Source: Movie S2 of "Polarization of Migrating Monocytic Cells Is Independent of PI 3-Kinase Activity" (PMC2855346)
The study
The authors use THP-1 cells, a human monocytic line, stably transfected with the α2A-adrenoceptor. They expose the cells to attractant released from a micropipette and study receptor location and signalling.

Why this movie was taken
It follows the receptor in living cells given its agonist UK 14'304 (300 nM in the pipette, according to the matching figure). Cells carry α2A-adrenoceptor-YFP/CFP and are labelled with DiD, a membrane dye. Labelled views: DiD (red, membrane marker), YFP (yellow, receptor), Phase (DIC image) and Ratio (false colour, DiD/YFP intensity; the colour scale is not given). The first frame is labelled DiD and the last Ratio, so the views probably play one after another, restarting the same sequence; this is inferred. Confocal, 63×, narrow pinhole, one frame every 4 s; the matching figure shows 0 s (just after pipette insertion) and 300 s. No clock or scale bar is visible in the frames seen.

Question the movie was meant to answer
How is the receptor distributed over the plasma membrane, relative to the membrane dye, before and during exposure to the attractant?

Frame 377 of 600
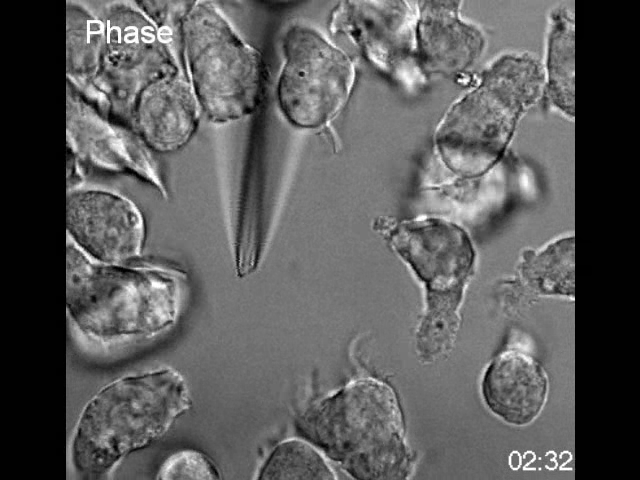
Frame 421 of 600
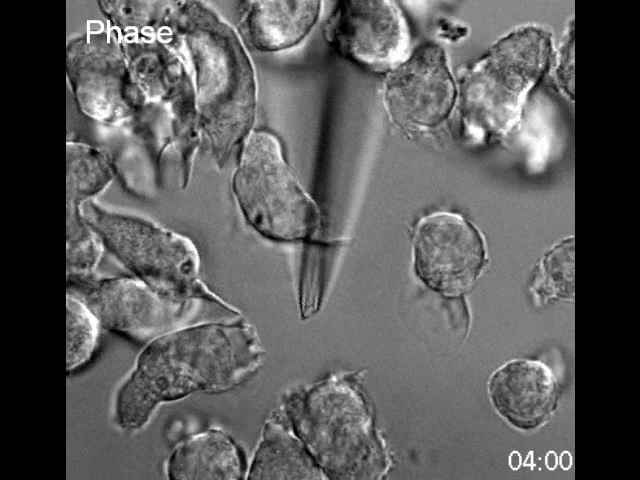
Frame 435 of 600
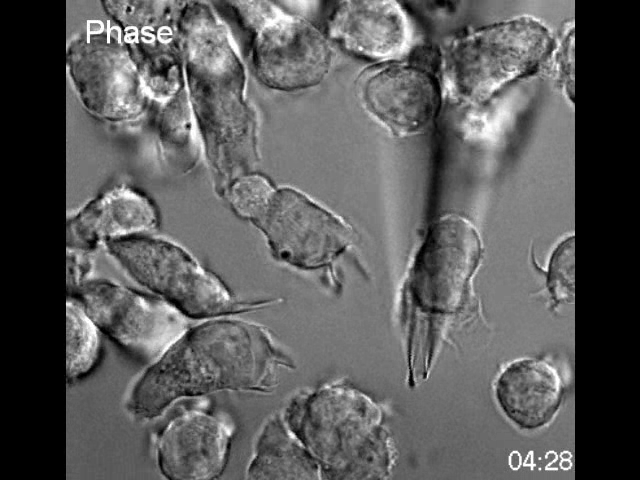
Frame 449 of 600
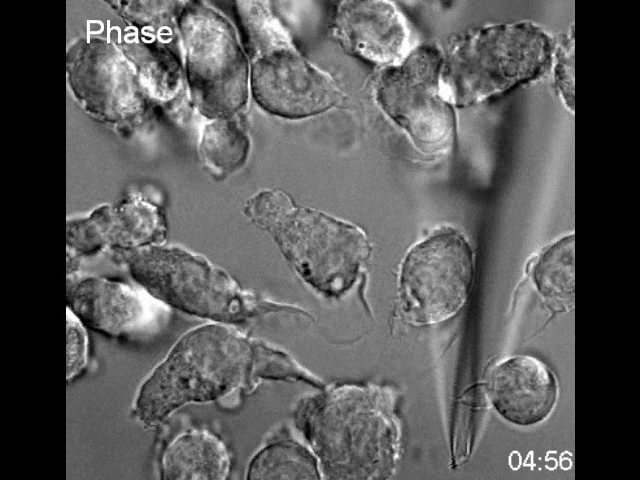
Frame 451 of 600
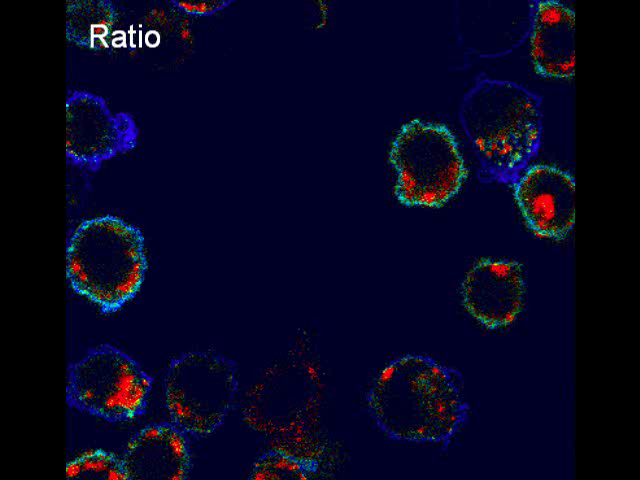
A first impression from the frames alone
The pole that contracts into a membrane-dense knob later releases the lamella that moves the cell. Seen: the cell withdraws its source-facing inner arm, draws its lower lobe into a compact knob rich in DiD and receptor, and rounds up. It then spreads a broad, thin sheet from that same end and the body follows. The knob becomes relatively receptor-rich in the ratio view just before spreading. Dye clusters lie at the sheet's base, so the new front opens on the organelle side rather than ahead of the nucleus as in the upper cell. Inference: the contracted pole may act as a store of folded membrane that is quickly deployed as a lamella, making a retraction site favoured for the next front. Alternatively, the tip moving to the cell's lower left set the direction and the shared site is coincidence. The known uropod-to-front reversal normally needs a strong gradient reversal, whereas here the sheet only partly faces the tip.

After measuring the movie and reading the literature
Migrating cell reopens a withdrawn front
In one filmed cell, a human monocyte-like cell pushed out a thin sheet, pulled it in to a membrane-dense lump, and about 50 seconds later opened another sheet at the same place, although the lump had by then flattened into the cell and was not shown to supply the new sheet.

This is one event in one cell, with no clear repeat in the five other movies opened (S3-S7) and one contrary cell in S6. Whether contracted sites are favoured, and why, was not testable here.

The sequence itself is real, but the first reader's account needs changing. The lower pole was not simply a rear lobe that became a front. It first carried a broad thin lamella of its own at 112-140 s. That lobe collapsed into a dense knob at about 164-204 s while the inner, source-facing arm was also withdrawn, and the cell rounded by 220-224 s. A new sheet opened at 224-228 s in almost the same direction (89-93 deg against 91-96 deg). A front closed and reopened: one of two withdrawn poles did so, which chance could easily give.

The pipette matters. At onset the tip lay about 65 deg from the sheet, but it had turned some 18 deg toward that pole shortly before and swept below the cell soon after. Another lobe then opened on the source-facing side. A retained polarity side, later steered by the source, is my inference, only modestly ahead of tip movement plus coincidence.

The claim that the knob becomes receptor-rich just before spreading fails. The distal DiD/YFP ratio is lowest 50-60 s before spreading and peaks at 224 s, as dye clusters approach the edge. Other contracted processes show the same cyan, consistent with plasma membrane free of organelles.

The store idea is weak. For it, receptor signal is held while the lobe compacts, the lower cortex holds three times the upper at 220 s, and it loses about 30k as the sheet starts. Against it, the lower half falls from about 170k to 64-69k before the sheet lifts it to 187k, so in this plane the residue cannot pay for the sheet. A single slice misses membrane above and below, so the store is neither shown nor excluded. The left arm, equally bright at 164 s, opened no immediate sheet, and in S6 the new front formed at the smooth former rear.

The paper reports that these cells can form a front at any site, including the uropod, after the source is moved, and says reorientation starts where membrane density is lower. Fig 5 gives only 0 and 300 s of this movie; Fig 8 shows other cells. Protrusion memory, excess surface on rounding and unfolding wrinkles are in print. What is left as new is a single same-pole reopening before the main tip sweep.

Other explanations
1. Tip movement chose the pole and the shared site is coincidence. For: the tip moved down about 35 px between 204 and 216 s, just before onset, and the cell later aligns with it; S6 and S7 fronts follow the moved tip. Against: the sheet is about 65 deg off the tip at onset and repeats the lobe that grew with the tip at 173-177 deg. About 0.35, alone or combined with chance.
2. The knob is a folded-membrane store deployed as the lamella. For: lower-half receptor signal is held while the lobe compacts (163-172k at 160-172 s); the lower cortex keeps about 3 times the upper (71k against 23k at 220 s), and loses about 30k by 244 s while the outer signal gains about 34k. Against: the knob is gone before onset; the lower half falls to 64-69k, then rises to 187k, so the in-plane residue cannot supply the sheet; the left arm, equally bright at 164 s, opens no immediate sheet; in S6 the front forms at a smooth pole. One thin plane, so membrane out of plane is unmeasured. About 0.12 as a site-specific cause.
3. Focus or plane change. For: sheet brightening at 244-252 s is abrupt, so its growth curve and the signal totals may partly be entry into the plane. Against: neighbour cell area stays about 4,150-4,290 px at 208-260 s and DIC shows the sheet independently. About 0.05 for the event, higher for the exact curve.
4. The cyan knob is a display/organelle effect rather than receptor enrichment: favoured (about 0.8). The ratio is low where plasma membrane lacks DiD organelles and rises as dye clusters move in.

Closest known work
Nearest: PMC2855346 (opened, source): same cells, new front at an unexpected pole; differs, the source is moved and a former rear becomes front. Left as new: one withdrawn front reopening at the same pole before the main tip sweep.
PMC7877599 (opened, passages): Dictyostelium remember pseudopod position for about 20 s and polarity axis for about 2 min, with memory indicators also in neutrophils; same, next protrusion at the previous site or side; differs, no full retraction to a knob and not monocytes.
PMC4807848 (opened, passages): rounding cells store excess surface in bleb-like protrusions, with a folding-unfolding process; differs, not a test of where the next front forms.
PMC5575107 (opened, passages): neutrophil wrinkles flatten locally to supply phagocytosis and spreading; differs, not tied to a retracted pole.
PMC5636814 (search abstract only): flattened Dictyostelium migrate without membrane reservoirs or area change.

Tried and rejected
Whole-rim ratios by sector: contaminated by DiD organelles and, in upper sectors, by the touching neighbour; distal and 5-px bands used instead, and the 5-px band may still include organelle signal. Whole-cell area before about 172 s includes neighbour contact. Saturation: up to 22% of tip-zone DiD pixels at 204 s, none in the edge band. Focus: neighbour steady to about 268 s, its area then drifts. S5 monocytes too small at the sampling used. Cell centre was set by hand. No statistics are possible with one event.

